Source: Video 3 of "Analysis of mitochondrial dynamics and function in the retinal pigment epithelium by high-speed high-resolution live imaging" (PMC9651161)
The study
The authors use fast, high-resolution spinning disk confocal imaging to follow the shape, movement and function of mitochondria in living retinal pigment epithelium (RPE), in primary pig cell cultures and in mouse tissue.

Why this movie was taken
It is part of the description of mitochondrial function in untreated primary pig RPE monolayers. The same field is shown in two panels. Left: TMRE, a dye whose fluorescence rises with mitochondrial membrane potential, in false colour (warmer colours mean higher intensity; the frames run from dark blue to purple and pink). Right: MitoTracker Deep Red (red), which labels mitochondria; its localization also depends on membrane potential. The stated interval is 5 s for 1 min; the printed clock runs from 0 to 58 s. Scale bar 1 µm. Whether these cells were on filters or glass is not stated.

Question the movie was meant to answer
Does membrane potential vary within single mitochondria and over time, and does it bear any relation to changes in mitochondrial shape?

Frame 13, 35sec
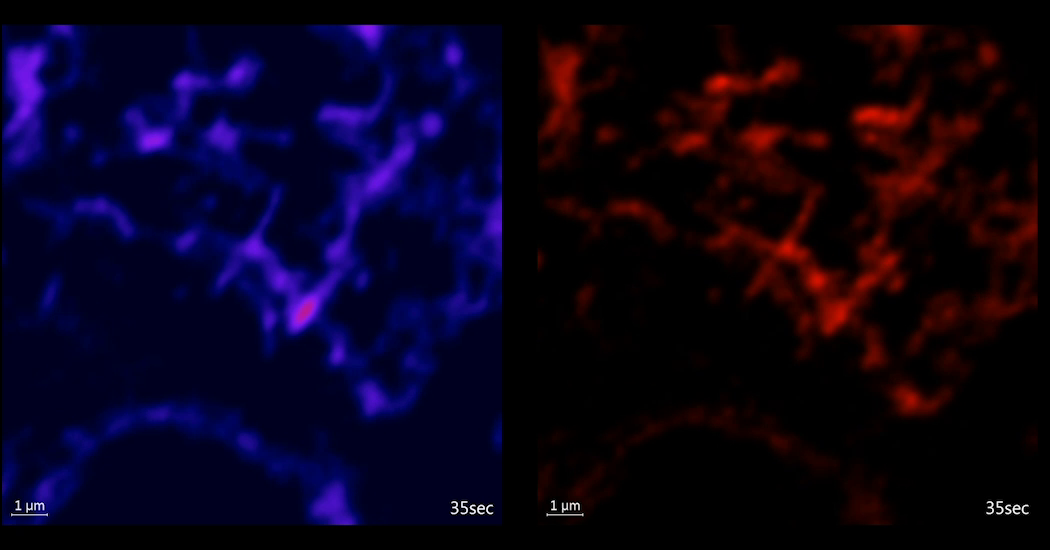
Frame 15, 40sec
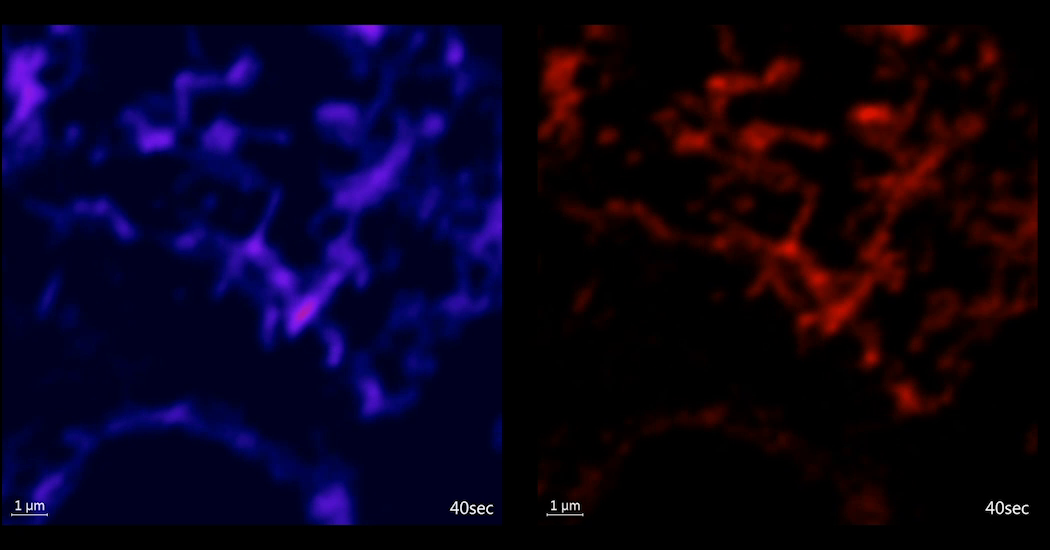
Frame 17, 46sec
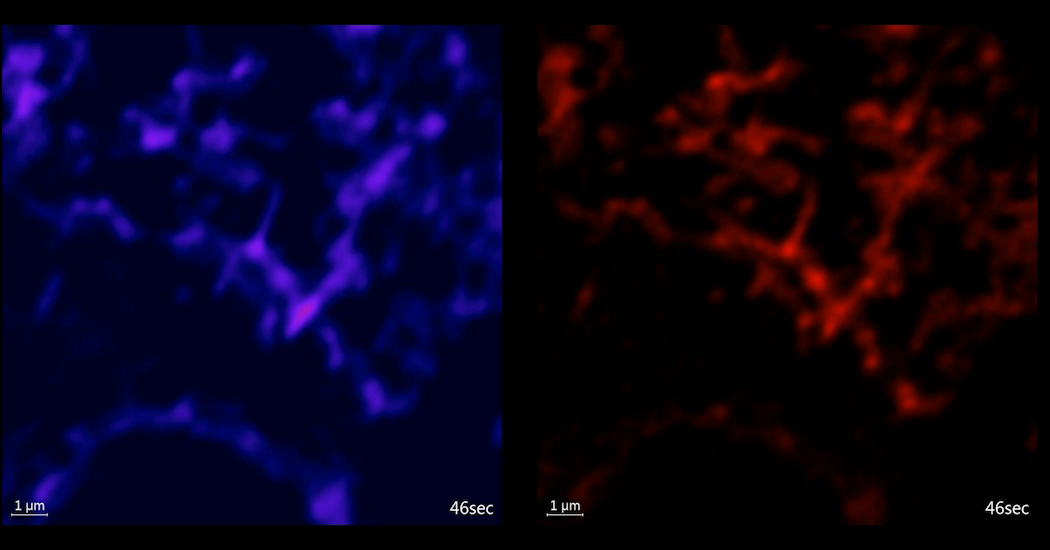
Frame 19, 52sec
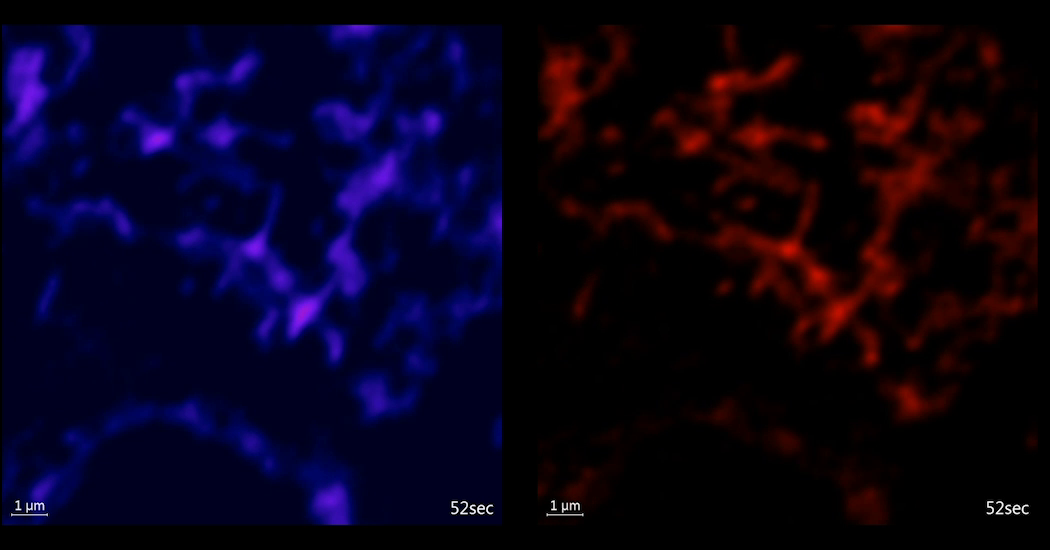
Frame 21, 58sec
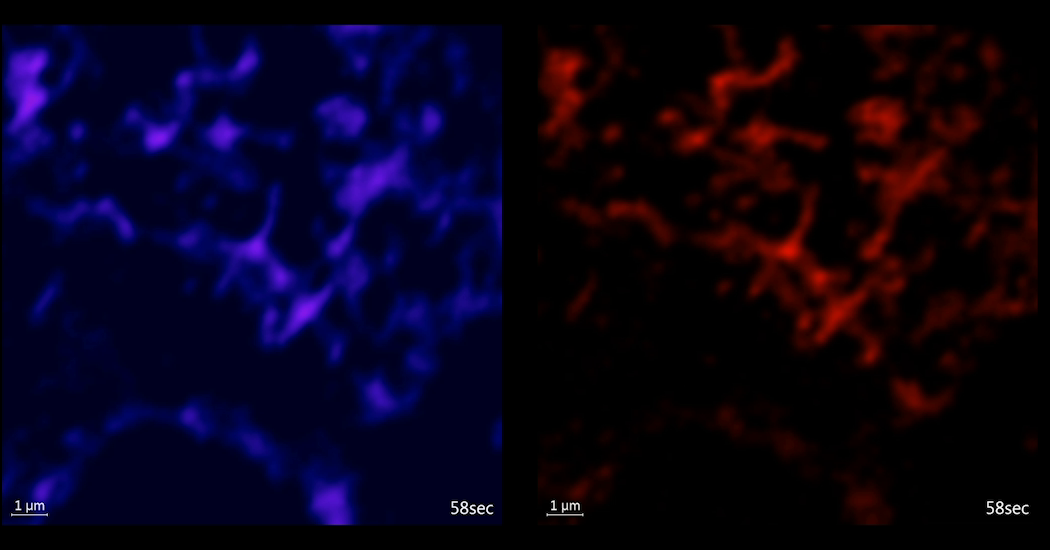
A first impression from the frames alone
One round mitochondrion loses most of its TMRE while staying in place. Seen: its TMRE is steady until 46 s, falls by more than a third by 52 s, and is well under half by 58 s. Its outline and position barely change. MitoTracker is nearly unchanged at first and about a quarter lower at the end. The network's TMRE falls much less over the same images. Known: TMRE leaves reversibly when inner-membrane voltage drops, while MitoTracker is retained better. Inference: a single electrically separate organelle is depolarizing, through permeability-transition flickering, a calcium load or light damage. The lag of MitoTracker behind TMRE would fit a voltage loss that comes first. The movie ends before any recovery.

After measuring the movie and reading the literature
One round mitochondrion loses its voltage dye
In one pig retinal support cell culture, one small round mitochondrion loses well over half of its voltage-sensitive dye within about 12 seconds without moving, while a second mitochondrial dye mostly stays, which suggests but does not prove a loss of membrane voltage.

What would decide this is missing: a z-stack, a voltage-independent matrix protein, a longer recording, and light-dose or cyclosporin tests. What follows is one event in one movie.

Mitochondria hold TMRE only while their inner membrane is charged, so one that dims in TMRE but not in a better-retained dye may have lost its voltage. The first reader reported such an event in the last 12 seconds of a recording of pig retinal pigment epithelium.

The fall is there. With the false colour undone, the round body about 2 µm beyond the cluster's round tip holds its TMRE to 46 s, then reads 0.60 at 52 s and 0.32 at 58 s; MitoTracker reads 0.95 and 0.72. It stays within 0.1 µm and its MitoTracker outline keeps its size, although its TMRE image widens at 46 s. The last frame is displayed darker. Matching every frame to the whole field gives a gentler fall from 46 s: 0.68 then 0.43 for TMRE, 1.00 then 0.78 for MitoTracker.

Is it voltage? In 197 stationary tracks that kept MitoTracker, 3 lost more than half of their TMRE, the target among them; in the mirror test, 0 of 225 lost MitoTracker and kept TMRE. That asymmetry, and a target far off the trend linking the two dyes, favour a local voltage loss. I put it at about 60%.

Evidence the other way is real. Three against none is a small difference. One of the other two events bottoms in a frame where TMRE is low in much of the field. A network element dips in TMRE alone for one time point and recovers, which may be a flicker or a sign that the two channels do not sample the same plane. The target's nearest small neighbour dims in both dyes. In a MitoTracker-only movie, losses this large occur in 6 of 1502 tracks without any voltage reading. Mouse tissue in Video 9 shows none in 1262 tracks.

Seen: a selective, stationary fall in TMRE. Untested: its cause. Permeability transition, calcium and light remain guesses, and electrical separateness is not shown, because TMRE bridges to the neighbour. The claimed lag of MitoTracker rests on one time point.

The source paper does not describe or plot it: Figure 3C covers another part of this field up to 12 s, and Figure 6D is mouse tissue. The nearest published case is a HeLa mitochondrion that loses about 85% of TMRE and regains it within seconds; light-induced flickering in myotubes is also known. Only the cell type would be new.

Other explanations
1. Axial movement or tilt combined with channels not sampling the same plane or moment; about 30%. For: a network element (full frame x 355, y 257) dips in TMRE to 0.59 in one time point and returns to 0.91 while MitoTracker is 0.94 and then 0.79 (also); target and its nearest neighbour lose both dyes in frame 21. Against: two successive, progressive low points; stable MitoTracker outline; no systematic lag (correlation of changes 0.53 at zero lag, -0.05 to -0.10 at one step); no mirror-image event below 0.5 in 225 tracks.
2. Display offset or clipping: a certain contributor, below 5% as the whole cause. Frame 21 intercept is about -2.2 units; full correction moves 0.34 to 0.43.
3. Bleaching: below 3% as whole cause. Field TMRE declines 19.3 to 13.4 over the movie, but similar bodies keep 0.92 in these two steps and the drop survives frame correction.
4. Contact or exchange with the neighbour below: about 5%. TMRE widens and bridges at 46-52 s, but the neighbour does not brighten.

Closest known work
Nearest: PMC6856616 (opened). HeLa cells with TMRE and MitoTracker Green: one mitochondrion depolarizes at ~9 s, loses ~85% of TMRE, and repolarizes at ~16 s. Same: one organelle, seconds, TMRE lost while a second dye is kept. Differs: recovery seen, voltage-insensitive reference, deliberate 488 nm light, other cell. What is left as new here is only the cell type (primary pig RPE), in one unrecovered example.
PMC4244163 (opened): light-induced, cyclosporin-sensitive TMRM flickering in mouse myotubes; differs in tissue and in having a mechanism test.
PMC8278022 (opened): spontaneous transient depolarization in isolated pig-heart mitochondria and H9c2 cells with TMRE; differs in preparation.
PMC5404225 (opened): ion-beam-induced local TMRE loss; MitoTracker Green kept. Differs in stimulus.
PMC11083894 (opened): TMRM on spinning disk; no single-organelle event in the passages read.
PMC6762873 (Buckman & Reynolds): not openly available.
Two RPE searches returned no paper on single-mitochondrion flicker in RPE; titles and abstracts only.

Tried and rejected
Bleaching and display offset, by brightness matching and per-frame gain/offset matching. Plain equal defocus, by regressing TMRE on MitoTracker change. Fixed channel lag, by lagged correlation. Further events as repeats: of 471 unrestricted tracks the target ranks 4th in unexplained TMRE loss, and the three above it are poorer cases, including one that lost both dyes; I do not count any as repeats. Movement baseline: one-dye losses below 0.35 in two steps occur in 3 of 325 bright TMRE tracks and 1 of 466 MitoTracker tracks here, and 6 of 1502 in Video 1, so such losses are rare but movement or focus alone can produce them. Recovery: untestable, the movie ends.

